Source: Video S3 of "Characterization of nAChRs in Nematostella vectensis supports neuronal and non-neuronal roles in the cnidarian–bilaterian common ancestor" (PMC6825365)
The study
The authors catalogue the acetylcholine receptors of this cnidarian, map where the receptor genes are expressed, and add receptor-activating or receptor-blocking drugs to living polyps while filming them.

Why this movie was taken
It is part of the basic test of acetylcholine alone. A group of live polyps lies in a concave depression slide in Nematostella medium (1/3 artificial seawater). In the general protocol, polyps are first left to relax, filmed for about 1 min as a baseline, then given the drug and watched further. Here the drug is 10 mM acetylcholine; a printed label, "10mM Acetylcholine +", indicates its addition. Single view, 1× magnification, no fluorescent marker described. Red and magenta arrows, added by the authors, point to example animals. The stated rate is 4 frames per second; whether this is recording or playback speed is unclear. No clock or scale bar is seen in the frames supplied. Polyp age and strain are not stated for this movie.

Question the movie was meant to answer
Does the polyps' posture or movement change after acetylcholine is added, and if so in which body parts, when, and in how many animals?

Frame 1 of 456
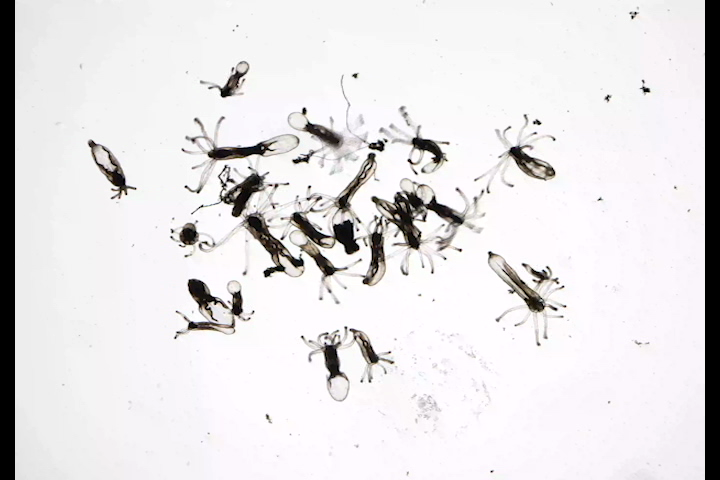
Each of these roughly two dozen *Nematostella* polyps is a fluid-filled tube with a ring of hollow tentacles around the mouth and a rounded foot, the physa, at the other end. From other work, its muscle lies in the two epithelial layers: longitudinal fibres in the tentacle ectoderm, retractor and parietal muscles along the gastrodermal mesenteries, and circular fibres in the gastrodermis. These work against the enclosed fluid, so longitudinal contraction shortens the body or tentacles, while relaxation and circular squeezing help lengthen them. A nerve net coordinates this. Acetylcholine drives muscle through nicotinic receptors in many bilaterians; the experiment asks whether adding it moves these polyps, and whether tentacles and column respond alike.

No addition label is present, so this is probably the baseline. Most polyps look relaxed: many hold long, slender tentacles spread from the mouth, and several columns are elongated. The mesenteries and other thick inner tissue block transmitted light, whereas several physae are clear, thin-walled bulbs, indicating that fluid distends them. The animals are not uniform, however; a few are compact or short-tentacled, so each must be compared with its own starting posture. A single frame cannot reveal spontaneous movement, and overlap in the central cluster will make individual tentacles hard to follow.

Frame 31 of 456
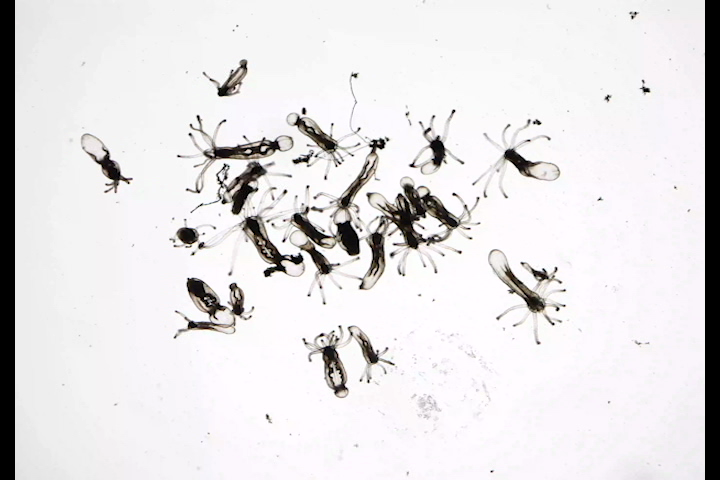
The polyps are already moving on their own before any addition label appears: their columns squeeze fluid back and forth along the gut cavity, probably by peristalsis. In the long polyp lying beside the central cluster, the constriction above the physa shifts steadily footward; the large clear physa shrinks to a small bulb while clear pockets open in the column behind it. The polyp of the lower pair with the larger physa does the same. The isolated animal at the group's edge shows the opposite phase, its column pinching in the middle as the foot inflates. Circular muscle contracting locally would displace fluid this way, and from other work such waves travel from mouth to foot. A distended physa is therefore often a passing phase, not a fixed resting shape.

The animals are out of step, suggesting each generates its own rhythm. Most tentacles stay long and spread, so this is the baseline for acetylcholine; one crown merely comes into focus.

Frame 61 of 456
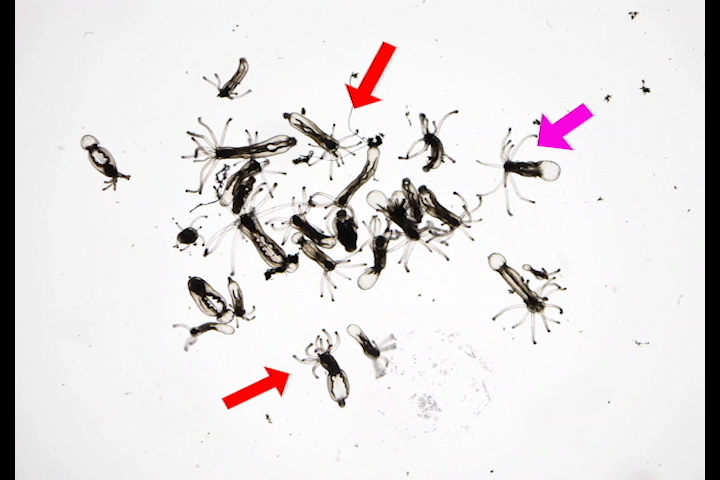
Still with no addition label, the polyps continue their spontaneous peristalsis, and several waves now run far enough to show their direction. In the isolated polyp at the group's edge, the mid-column constriction moves footward; its large physa shrinks while a clear space opens behind the pinch. This supports a travelling band of circular-muscle contraction, with displaced gut fluid probably slipping back through the narrowed lumen. The long polyp beside the cluster has finished its wave: its terminal bulb is gone and the column is smoothly refilled. A polyp low in the cluster enters the opposite phase, its column narrowing as its foot swells, so the animals remain out of step.

Tentacles sway, and some blur as they leave the focal plane, but most crowns stay long and spread. The magenta-marked polyp rounds its physa and shifts its tentacles without a clear general retraction. Column pinching and tentacle bending alone therefore cannot be taken as an acetylcholine response.

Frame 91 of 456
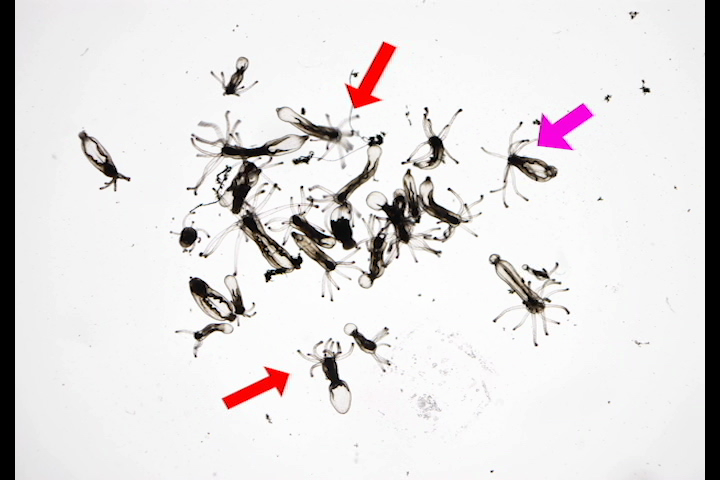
Still with no addition label, the polyps carry their peristaltic cycles through to completion, and some start new ones, so the rhythm repeats without added drug. In the magenta-marked polyp the pinch above the physa travels footward; its large clear bulb shrinks and merges into a tapered column. The isolated animal's wave likewise runs out at the foot, leaving a smooth spindle. In the lower red-marked polyp the small terminal nub disappears, then the foot swells into a clear bulb below a narrow, dark column. Probably the circular muscle at the tip relaxes and gut fluid refills it, perhaps as the next squeeze starts higher up. That animal's small neighbour and the polyp at the group's upper edge each form a new neck and a rounded foot.

The phases remain unsynchronised. Most tentacles stay extended; the upper red-marked polyp's crown blurs as it leaves focus, which is not evidence of retraction.

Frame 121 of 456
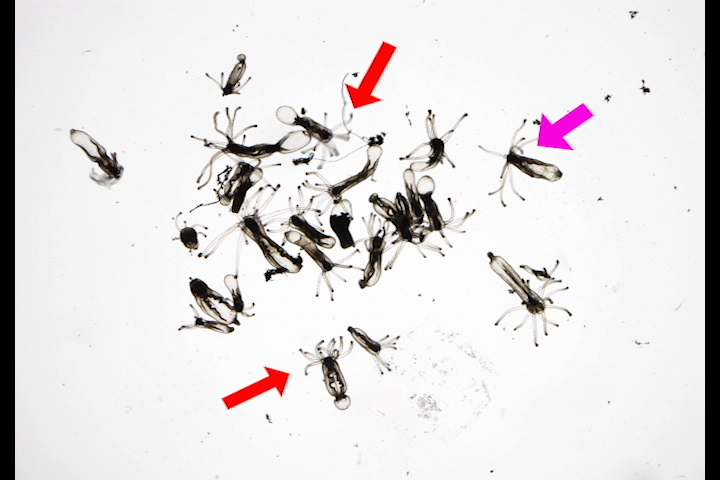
The polyps are still in undrugged peristalsis, with no addition label, and the lower red-marked polyp now shows nearly a whole wave. Its neck moves steadily footward, the large physa shrinks to a small bulb, and clear pockets reopen in the column behind. This supports the earlier idea that fluid slips back through the pinch as circular muscle relaxes in its wake. Its small neighbour, a polyp low in the cluster and another on the cluster's far side empty their terminal bulbs, while the upper red-marked polyp and a cluster animal inflate theirs. The waves remain unsynchronised.

Faster movements are superimposed on this rhythm. The upper red-marked polyp swings its crown into focus and out again, and the isolated polyp's oral end shifts and blurs as its column narrows. One-sided longitudinal contraction probably bends these animals; apparent shortening could be tilt. Most other crowns stay extended, so there is no group-wide retraction.

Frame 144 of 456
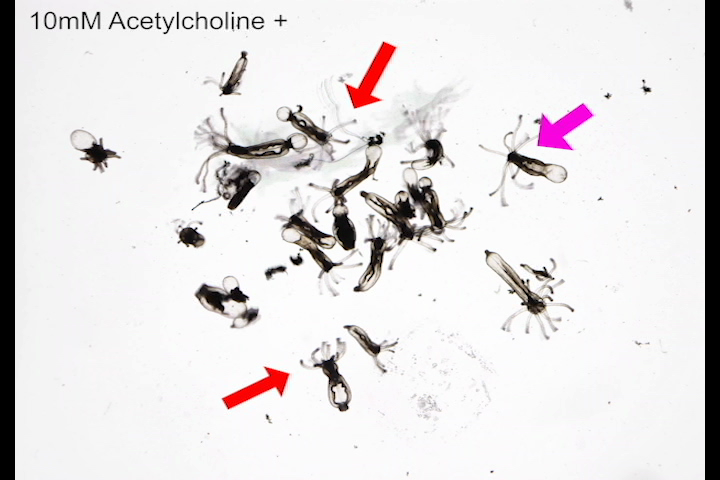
Acetylcholine is now being added, and the first disturbance is probably largely mechanical. When the label appears, the long-tentacled polyp at the cluster's edge is already blurred; soon it has gone from its place, leaving only the debris by its foot, so the inflow probably lifted it away. Pale streaks then cross the upper group, either poorly mixed solution or something swept past, while several crowns sway or blur. Drug exposure is probably still uneven.

A few animals may already be contracting. The isolated polyp, whose crown had come back into view, abruptly loses about a quarter of its body length, becoming a short, dark body with stubby tentacles and a swollen foot. The three polyps low beside the cluster are pushed together, their tentacles no longer clearly extended. Muscle driven by acetylcholine, a touch-like response to flow, or tilting could each explain this; in the study's medium-only movie one polyp contracts just this way when plain medium is added.

Elsewhere peristalsis continues: the long polyp beside the upper red-marked animal keeps shrinking its physa, as it did before addition, while the magenta-marked polyp rounds its foot with tentacles still long.

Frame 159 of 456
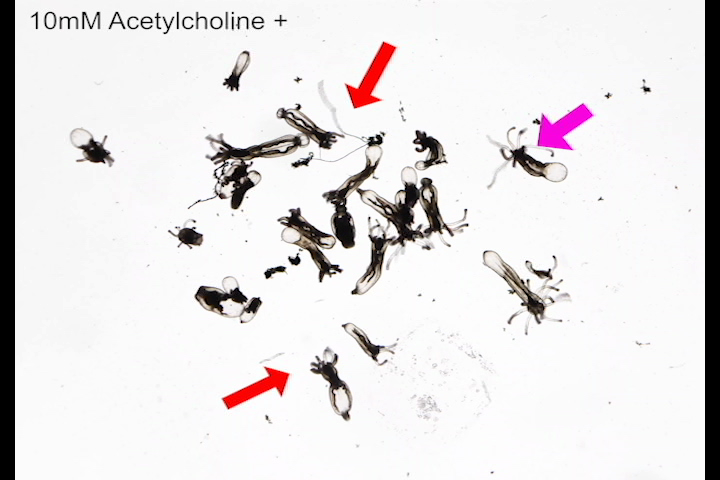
The polyps now retract their tentacles in animal after animal, most likely as acetylcholine reaches them and longitudinal muscle in the tentacle ectoderm contracts. The curved polyp near the inflow and several cluster animals draw in their crowns first. The upper red-marked polyp and its long neighbour follow, then the upper-edge animal and the lower red-marked one, their long, translucent tentacles becoming short, dark stubs as the walls thicken and fluid is probably pushed into the body cavity. The magenta-marked polyp and the long outlying one are only partly shortened, and some crowns in the cluster remain long, which fits uneven mixing.

Most columns stay elongated, so the strongest early response is in the tentacles. Terminal bulbs shrink in both upper neighbours while the upper-edge polyp's foot swells, much like baseline peristalsis. The spread continues after the streaks fade. In the study's medium-only movie one polyp contracts while the other crowns stay long, so flow or touch could explain a few animals but probably not this spread through the group.

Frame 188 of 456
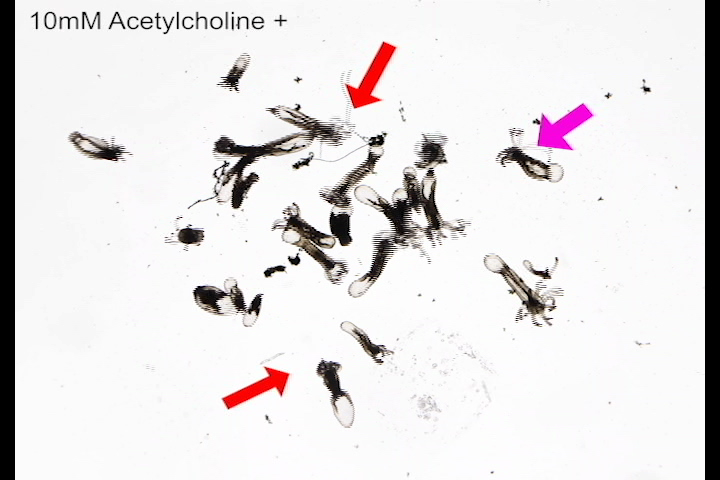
The acetylcholine-exposed polyps keep their tentacles contracted, and the response reaches animals that lagged before. The magenta-marked polyp pulls in its longest tentacles early in this interval; the long outlier's crown shortens and curls more gradually. The lower red-marked polyp's crown is now a dark knot of stubs. Probably the ectodermal longitudinal muscle is staying active, since no crown clearly re-extends, though some cluster tentacles remain fairly long.

The columns do not lock into one contracted state. The isolated polyp, short and swollen-footed just after addition, empties its bulb and lengthens into a spindle while its tentacles stay short, so its earlier compact shape was not a lasting contraction. The lower red-marked polyp loses its terminal nub and inflates its foot, as in baseline cycles; a cluster animal also swells its foot. Body-wall peristalsis therefore probably continues beneath the tentacle response.

Crowns of the curved and upper red-marked polyps lift or swing out of focus, and interlacing in the last frame obscures tentacle tips.

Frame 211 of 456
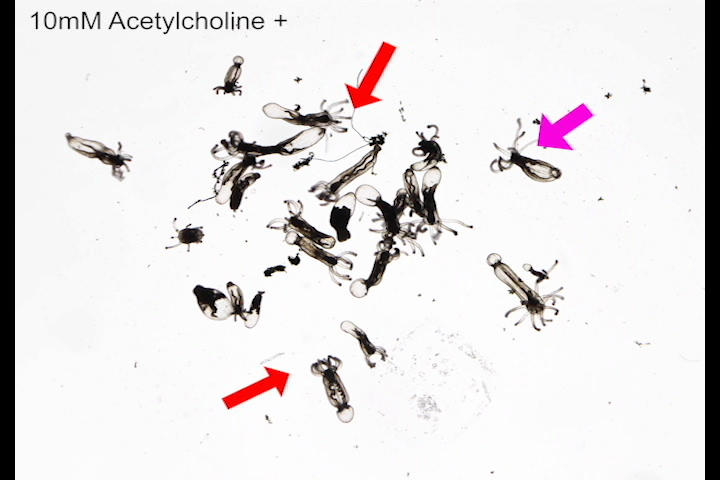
The polyps' tentacle contraction now begins to ease, although acetylcholine has not visibly been washed out. The magenta-marked polyp progressively lengthens and spreads its tentacles, the lower red-marked animal's dark knot opens into short, looped tentacles, and the long outlier fans its crown wider. Many tentacles remain short, thick or hooked, so ectodermal longitudinal muscle probably relaxes only partly, letting fluid refill the lumens. Receptor desensitisation, acetylcholine breakdown, dilution by mixing or muscle fatigue could each explain this; the movie cannot separate them. The upper red-marked polyp's crown also spreads, but returning focus accounts for part of that.

Peristalsis clearly survives the drug. The lower red-marked polyp's constriction moves footward as its large physa shrinks to a small bulb and clear pockets reopen behind it, repeating its baseline wave. The magenta-marked polyp's bulb merges into its column, while the upper-edge animal forms a neck and a dark cluster animal inflates its foot. Circular muscle therefore still contracts and relaxes locally, out of step between animals.

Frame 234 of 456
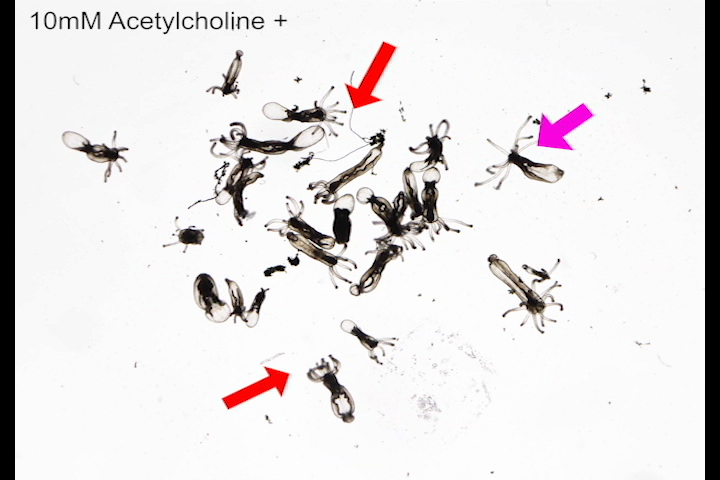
The polyps' tentacles continue to recover with acetylcholine still present: their longitudinal muscle is probably relaxing and fluid is refilling the hollow lumens. The magenta-marked polyp shows this best, as its curled tentacles uncurl and reach outward, mostly late in the interval. The isolated polyp fans its drooping crown, the lower red-marked animal's small neighbour lengthens its tentacles, and the curved polyp near the inflow raises longer ones. Recovery is uneven: the lower red-marked polyp opens its loops into tentacles that remain short and bent. The tentacle contraction is therefore transient in several animals, though the movie still cannot say why it fades.

Peristalsis goes on alongside. Two cluster polyps shrink their terminal bulbs while clear pockets open in the column behind, and the lower red-marked polyp's bulb dwindles to a dark nub, finishing its wave. The long outlier and upper-edge polyp also empty their tips, whereas the isolated polyp inflates its foot, so the animals remain out of step.

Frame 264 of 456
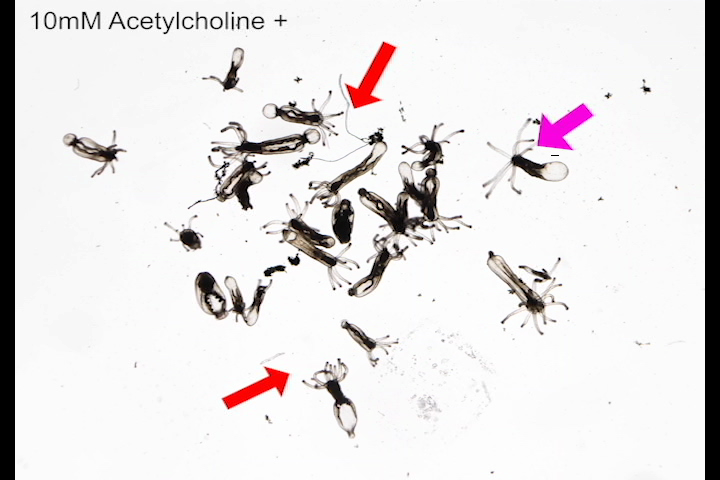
The polyps continue to recover their tentacles with acetylcholine presumably still in the dish, although recovery remains incomplete. The curved polyp near the inflow opens its raised crown into a wide fan about halfway through the interval, and the lower red-marked polyp gradually straightens and spreads its bent tentacles, probably as ectodermal longitudinal muscle loosens. The magenta-marked polyp's tentacles stay long. The upper red-marked polyp's long neighbour still has hooked tentacles, so relaxation differs between animals.

Body-wall peristalsis carries on in both phases. The upper red-marked polyp, its long neighbour, the dark cluster animal and the isolated polyp shrink their terminal bulbs while clear pockets open or widen in their columns, as in baseline waves. The magenta-marked and upper-edge polyps instead inflate their feet. Circular muscle is therefore not held in lasting contraction.

One polyp beside the long neighbour quickly swings its crown through a blur and ends compact and dark; bending or tilting could explain this as well as contraction.

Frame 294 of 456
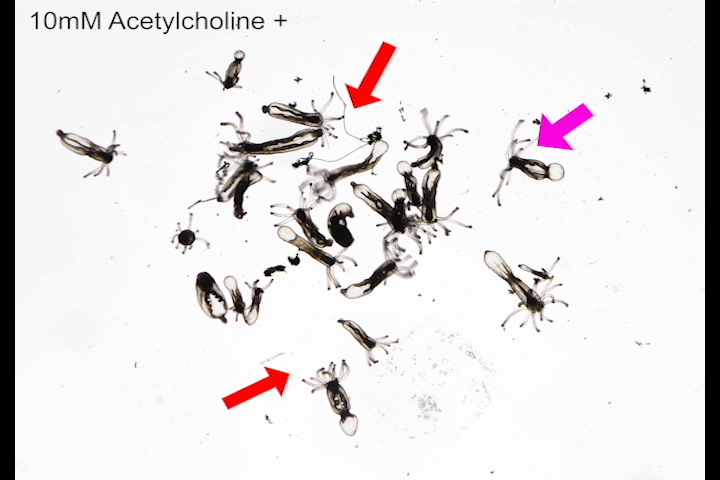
The polyps keep peristalsis running at close to its baseline form with acetylcholine presumably still present, so circular muscle and its pacing remain functional. In the magenta-marked polyp the neck above the foot moves footward; the large physa shrinks to roughly two-thirds of its width, still a round bulb, while a clear pocket widens behind it. The lower red-marked polyp loses its terminal nub, rounds its physa, then narrows above it as its column refills, beginning another cycle. The isolated polyp and the upper red-marked animal's long neighbour finish their waves with smooth feet, whereas the long outlier inflates its foot, so the animals stay unsynchronised.

Tentacle recovery largely holds without a new group-wide contraction. The magenta-marked crown swings and gathers, but several tentacles remain long; the lower red-marked crown again arches outward much as before addition, while others in the group are still hooked. Two cluster polyps lift or swing their crowns out of focus late in the interval, so their tentacle length cannot be judged. The dark cluster animal curls into a C, probably because longitudinal body-wall muscle contracts on one side.

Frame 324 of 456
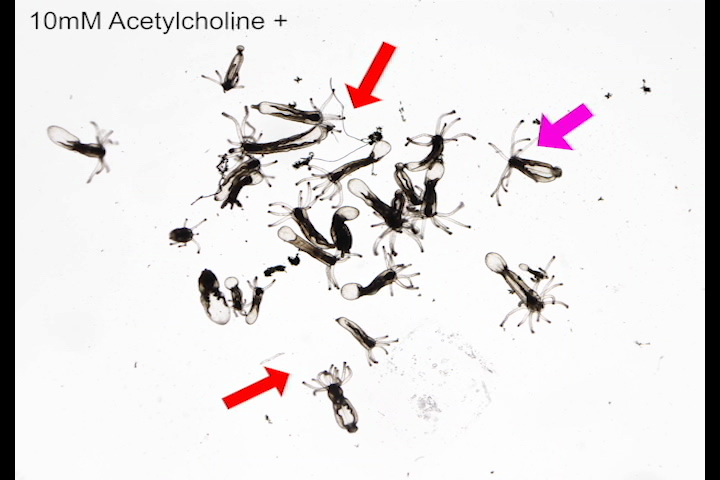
The polyps show no renewed tentacle contraction with acetylcholine presumably still present, and two crowns that could not be judged before now support recovery. The two cluster polyps that had swung out of focus settle back into the focal plane during the interval and display long, spread tentacles, so their blur was a bending movement, not retraction. The curved polyp's crown also stays wide. The lower red-marked animal's tentacles look short and arched, but they had the same arched shape and similar reach before addition, so this is its resting crown rather than lasting contraction. Ectodermal longitudinal muscle has probably relaxed in most animals.

Body-wall peristalsis continues out of step. The magenta-marked, lower red-marked and upper-edge polyps squeeze their terminal bulbs down to small tips as the column behind fills or clears, while the isolated and upper red-marked polyps and several cluster animals inflate their feet. The long outlier begins a new neck above its physa. The dark cluster animal's foot swells and its C opens only partly; the column stays bent, so one-sided longitudinal tension probably persists while circular muscle moves fluid through the bend.

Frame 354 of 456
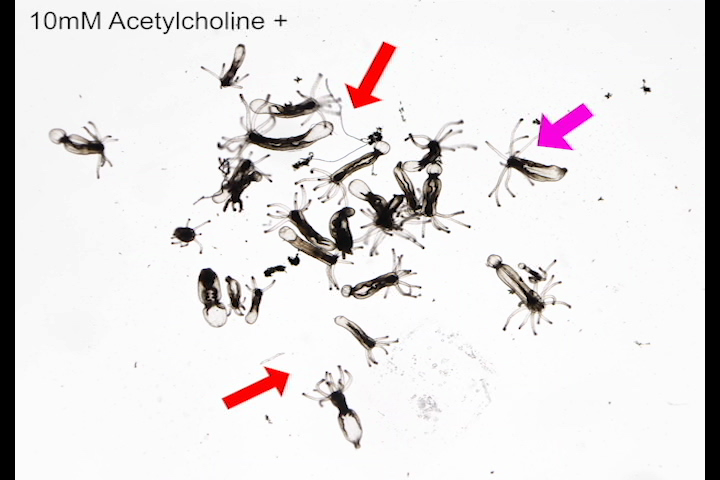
The polyps continue to drive fluid with travelling circular-muscle contractions, with acetylcholine presumably still present. The polyp low in the cluster shows nearly a whole wave: its round physa steadily shrinks to a small bulb while clear pockets open behind the footward-moving neck. The isolated polyp, long outlier and dark cluster animal do much the same, the last with its column still bent. Meanwhile the upper red-marked animal's long neighbour and the upper-edge polyp round out their feet, and the magenta-marked polyp's narrow tip refills, so the rhythms remain unsynchronised.

Tentacle recovery holds. The lower red-marked polyp's crown briefly blurs and then spreads in its usual arched form, with no clear change in reach. Its column narrows in the middle and lengthens as clear fluid distends the foot end. The magenta-marked crown stays long, and the upper red-marked polyp's long neighbour now reaches out tentacles that had been hooked, probably as ectodermal longitudinal muscle relaxes further. The upper red-marked and curved polyps swing their crowns late in the interval, but their tentacles remain visible and extended, which points to bending rather than renewed retraction.

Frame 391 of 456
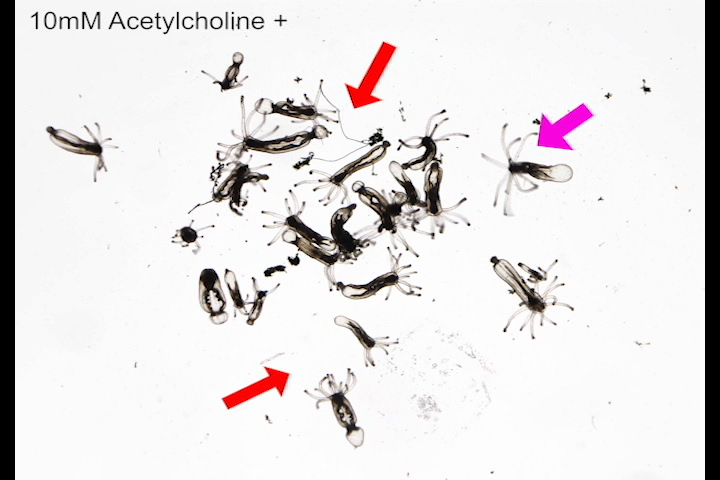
The polyps go on pumping fluid by peristalsis with acetylcholine presumably still present, and the lower red-marked animal shows how one cycle hands over to the next. Its terminal nub disappears as clear fluid rounds out the foot; then a neck forms above the physa, and scalloped clear pockets open in the column behind, probably where circular muscle relaxes and fluid fills the spaces between the mesenteries. Its wave resembles the baseline ones. The isolated polyp, long outlier and polyp low in the cluster run their waves out to small tips, and the long neighbour shrinks its physa, while the magenta-marked polyp inflates its foot. The animals are still not locked in phase.

No group-wide tentacle contraction returns. The lower red-marked crown arches but does not collapse into stubs, and the magenta crown swings with long tentacles. The curved polyp bends into a C with its crown spread, probably from one-sided longitudinal body-wall contraction. The upper red-marked and dark cluster animals' crowns blur or overlap, so their length is uncertain.

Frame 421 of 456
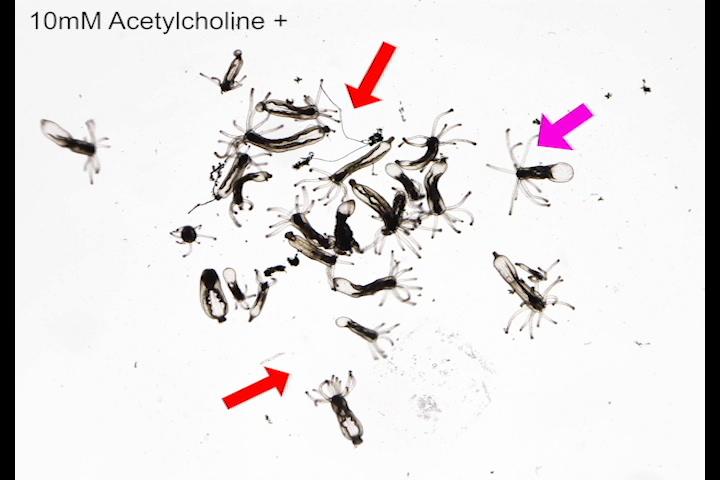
The polyps still complete and restart peristaltic waves with acetylcholine presumably present, so circular muscle keeps cycling much as at baseline. The lower red-marked polyp finishes the wave it had begun: its physa shrinks steadily to a dark nub while the clear pocket in its column widens. The upper red-marked polyp, its long neighbour, the upper-edge polyp and the broadest of the three low beside the cluster also empty their terminal bulbs. The isolated, dark cluster and low cluster animals instead distend their feet, and a neck sharpens above the magenta-marked polyp's physa, so the group remains out of step.

Tentacle recovery holds. A cluster crown that was out of focus resolves into long, spread tentacles, and the magenta-marked and curved polyps' crowns stay wide. The lower red-marked crown keeps the arched form and reach it had before addition. The dark cluster animal finally straightens after several intervals bent, so its one-sided contraction was prolonged, outlasting a full wave in that column; short, thick tentacles show at its mouth end, though overlap prevents judging them.

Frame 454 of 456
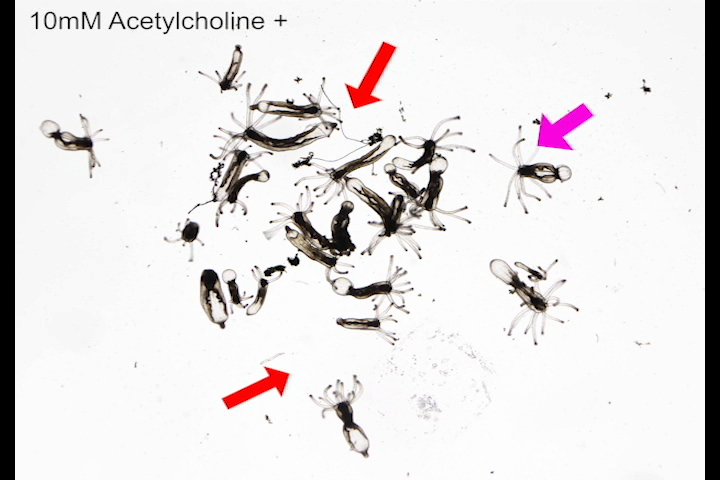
The polyps end the movie still running their own peristaltic cycles, with acetylcholine presumably still present. The magenta-marked, isolated and dark cluster animals narrow above the foot and shrink their physae while clear pockets open in the column behind. The lower red-marked polyp's foot instead distends below a tightening mid-column, and the upper red-marked polyp and long outlier refill their narrow tips. Circular muscle therefore still contracts and relaxes locally, out of step between animals. The lower red-marked polyp's small neighbour swings its column to a new heading with its tentacles long, probably by one-sided longitudinal contraction; other columns mostly hold their positions.

Most visible crowns stay extended, including the lower red-marked animal's arched one.

Across the movie, the clearest change after addition is a temporary tentacle contraction in many animals, probably by ectodermal longitudinal muscle, while columns keep pumping. The study's medium-only movie shows no such group-wide loss of tentacle length, so acetylcholine is the likelier cause. Why the contraction fades, and whether nicotinic receptors on muscle or nerves mediate it, cannot be read from this movie.

